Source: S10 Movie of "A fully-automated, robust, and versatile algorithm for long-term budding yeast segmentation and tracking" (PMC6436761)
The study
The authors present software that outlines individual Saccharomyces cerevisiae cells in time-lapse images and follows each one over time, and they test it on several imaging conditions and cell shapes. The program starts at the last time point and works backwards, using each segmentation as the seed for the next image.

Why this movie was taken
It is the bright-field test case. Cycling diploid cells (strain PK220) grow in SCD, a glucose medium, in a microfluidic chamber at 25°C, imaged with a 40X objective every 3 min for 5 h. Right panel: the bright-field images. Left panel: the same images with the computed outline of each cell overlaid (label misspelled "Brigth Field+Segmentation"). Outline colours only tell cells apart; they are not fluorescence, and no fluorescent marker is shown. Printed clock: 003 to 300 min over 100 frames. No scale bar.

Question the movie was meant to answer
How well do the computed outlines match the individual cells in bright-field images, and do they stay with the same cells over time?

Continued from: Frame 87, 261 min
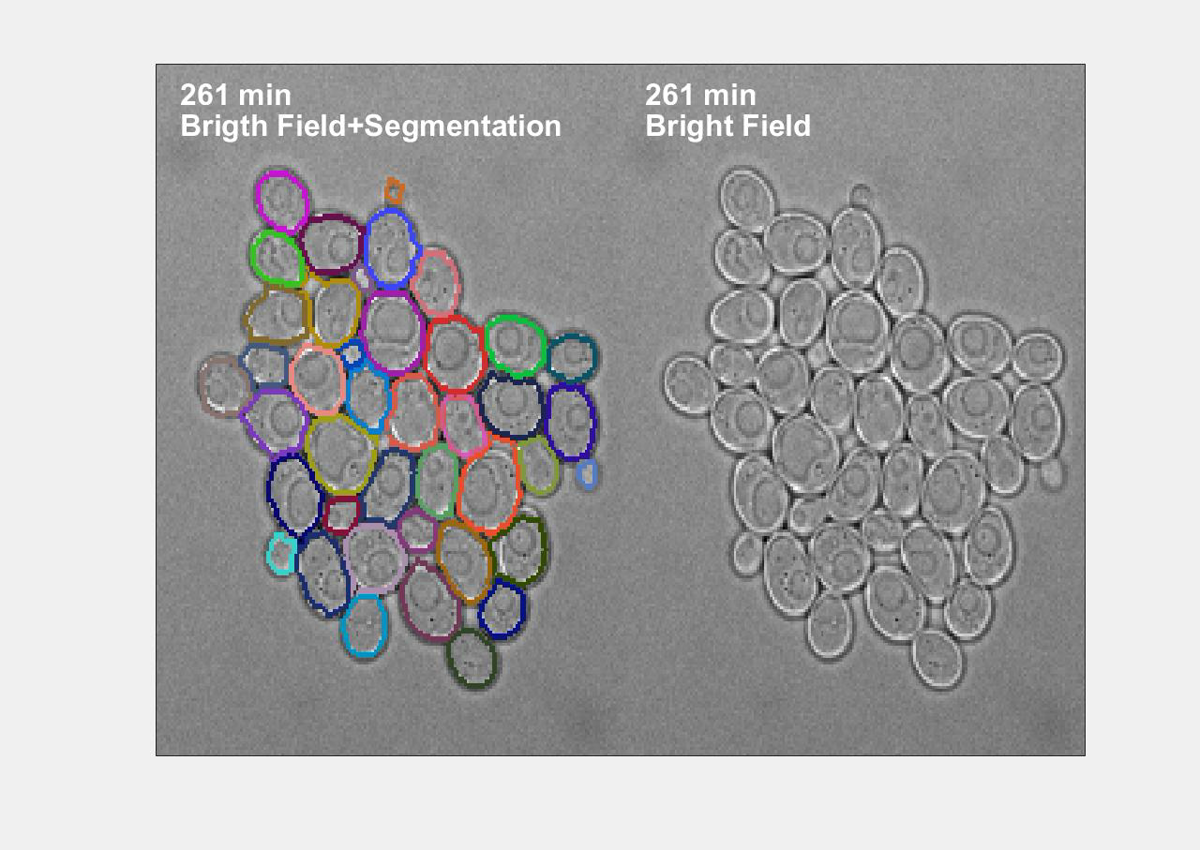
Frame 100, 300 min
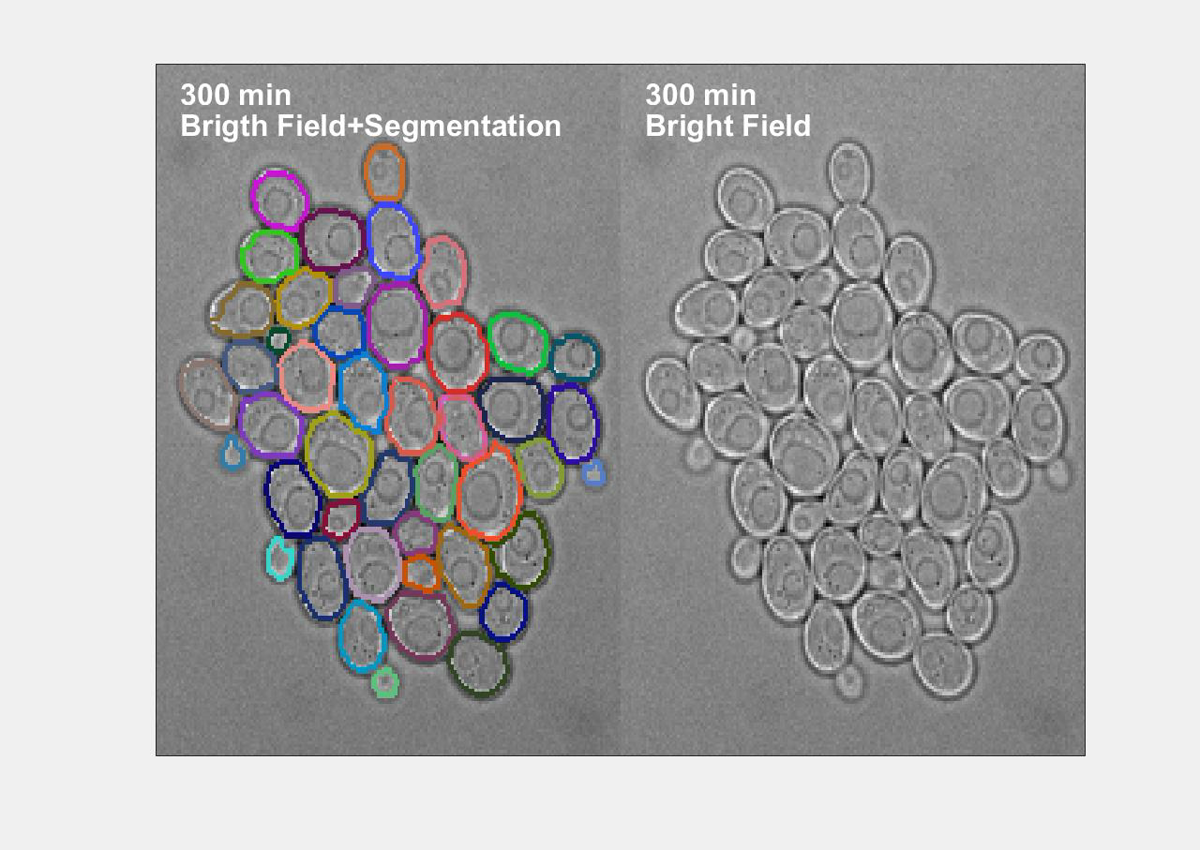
The colony ends the movie still dividing, with young buds filling at its edge and inside. The top bud grows from a dot into an oval cell, while its mother hardly enlarges, as expected for bud-directed secretion. The two cleft objects beside the top mother become walled bodies, so they were buds. One may be hers.

By about 276 to 279 min, the lower bud that emerged around 198 min puts out its own at its outer tip, probably its first. At about the same time a bud appears against the left daughter, near her first bud; its contact with her rim makes her the likelier mother. In the lower cleft, a strip that was still empty at 279 min brightens at about 285 min and widens into a probable bud as the cell below swings crosswise. The right-hand daughter's bud, which never gains a clear rim, and one at the lower left remain small, through slow growth or unfavourable focus.

About 45 outlined bodies, against ten at the start, imply roughly two doublings. Outlines follow most cells here, where backward tracking begins. The tiny object left of the central cluster has grown from a dot into a round body, so it too is probably a bud.

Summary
Budding yeast multiply by building each daughter outside the mother. After Start, Cdc42 polarises secretion to one cortical site, and turgor expands the new wall there while the mother grows little. This is known from other work; the movie shows only cell outlines and growth. The clone began with eight large cells and two small bodies. Five outer cells budded between about 15 and 42 min, and a bud inside the colony probably followed at 45 to 48 min. A second wave, including the two former small bodies, came from about 72 to 87 min. The top and upper-right mothers rebudded at about 126 to 135 min, some 105 to 110 min after their first buds. Their daughters budded next, at about 138 to 156 min, and another daughter did so by 183 min. Interior buds pushed neighbours apart, and some cells turned by tens of degrees, notably around 207 to 258 min. By 300 min the colony held 45 outlined bodies against ten, about 2.2 doublings, with young buds still filling.

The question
The movie answers partly. Outlines fit most walled cells well, best at 300 min, where backward tracking starts. Individual large cells, such as the top mother, keep one outline from 003 to 300 min, through crowding. Errors concentrate on small buds and weak edges. Exposed buds are outlined about 3 to 27 min after they emerge; the bottom bud is missed until 036 min and the right-hand daughter's bud until 207 min. In the crowded interior the opposite error occurs: outlines sit in empty gaps before any bud is visible, by over 20 min in the cleft above the bottom bud and about an hour in the central gap. Outline onset is therefore a poor clock for bud emergence in either direction. There is no hand-drawn reference, so accuracy and identity swaps in crowded regions cannot be measured.

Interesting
Two buds stay small. The right-hand daughter's bud (183 min) and the lower-left cell's bud (180 min) are still small at 300 min, while the left daughter's bud fills quickly. The first never gains a clear rim, which favours a bud lying out of focus; the second is rimmed and hardly grows after about 228 min. A checkpoint or poor polarity could also delay them. Confidence is low to moderate; z-stacks with septin and nuclear markers would tell.

Daughters repeatedly place their first bud at the outward tip, as on the upper-left, upper-right, right-hand and top mother's second daughters. This fits distal budding in virgin diploids, which depends on Bud8 (PMC3577668), but free space could bias both growth and detection, and the top daughter budded from her shoulder. Confidence is moderate; stain bud scars, delete *BUD8*, or grow isolated cells.

Cells rotate in two ways. The upper-left daughter turns about 70° over 228 to 258 min, spread across the half hour, while a bud fills beneath her. The lower-right oval cell turns from crosswise at about 213 min and finishes with a quicker step between 234 and 237 min, then stops. Steady pushing could explain the first; slipping or septum separation may release stored compression in the second. The turns are clear, the causes are guesses; image septa with a Myo1 or chitin marker, faster, and vary confinement.

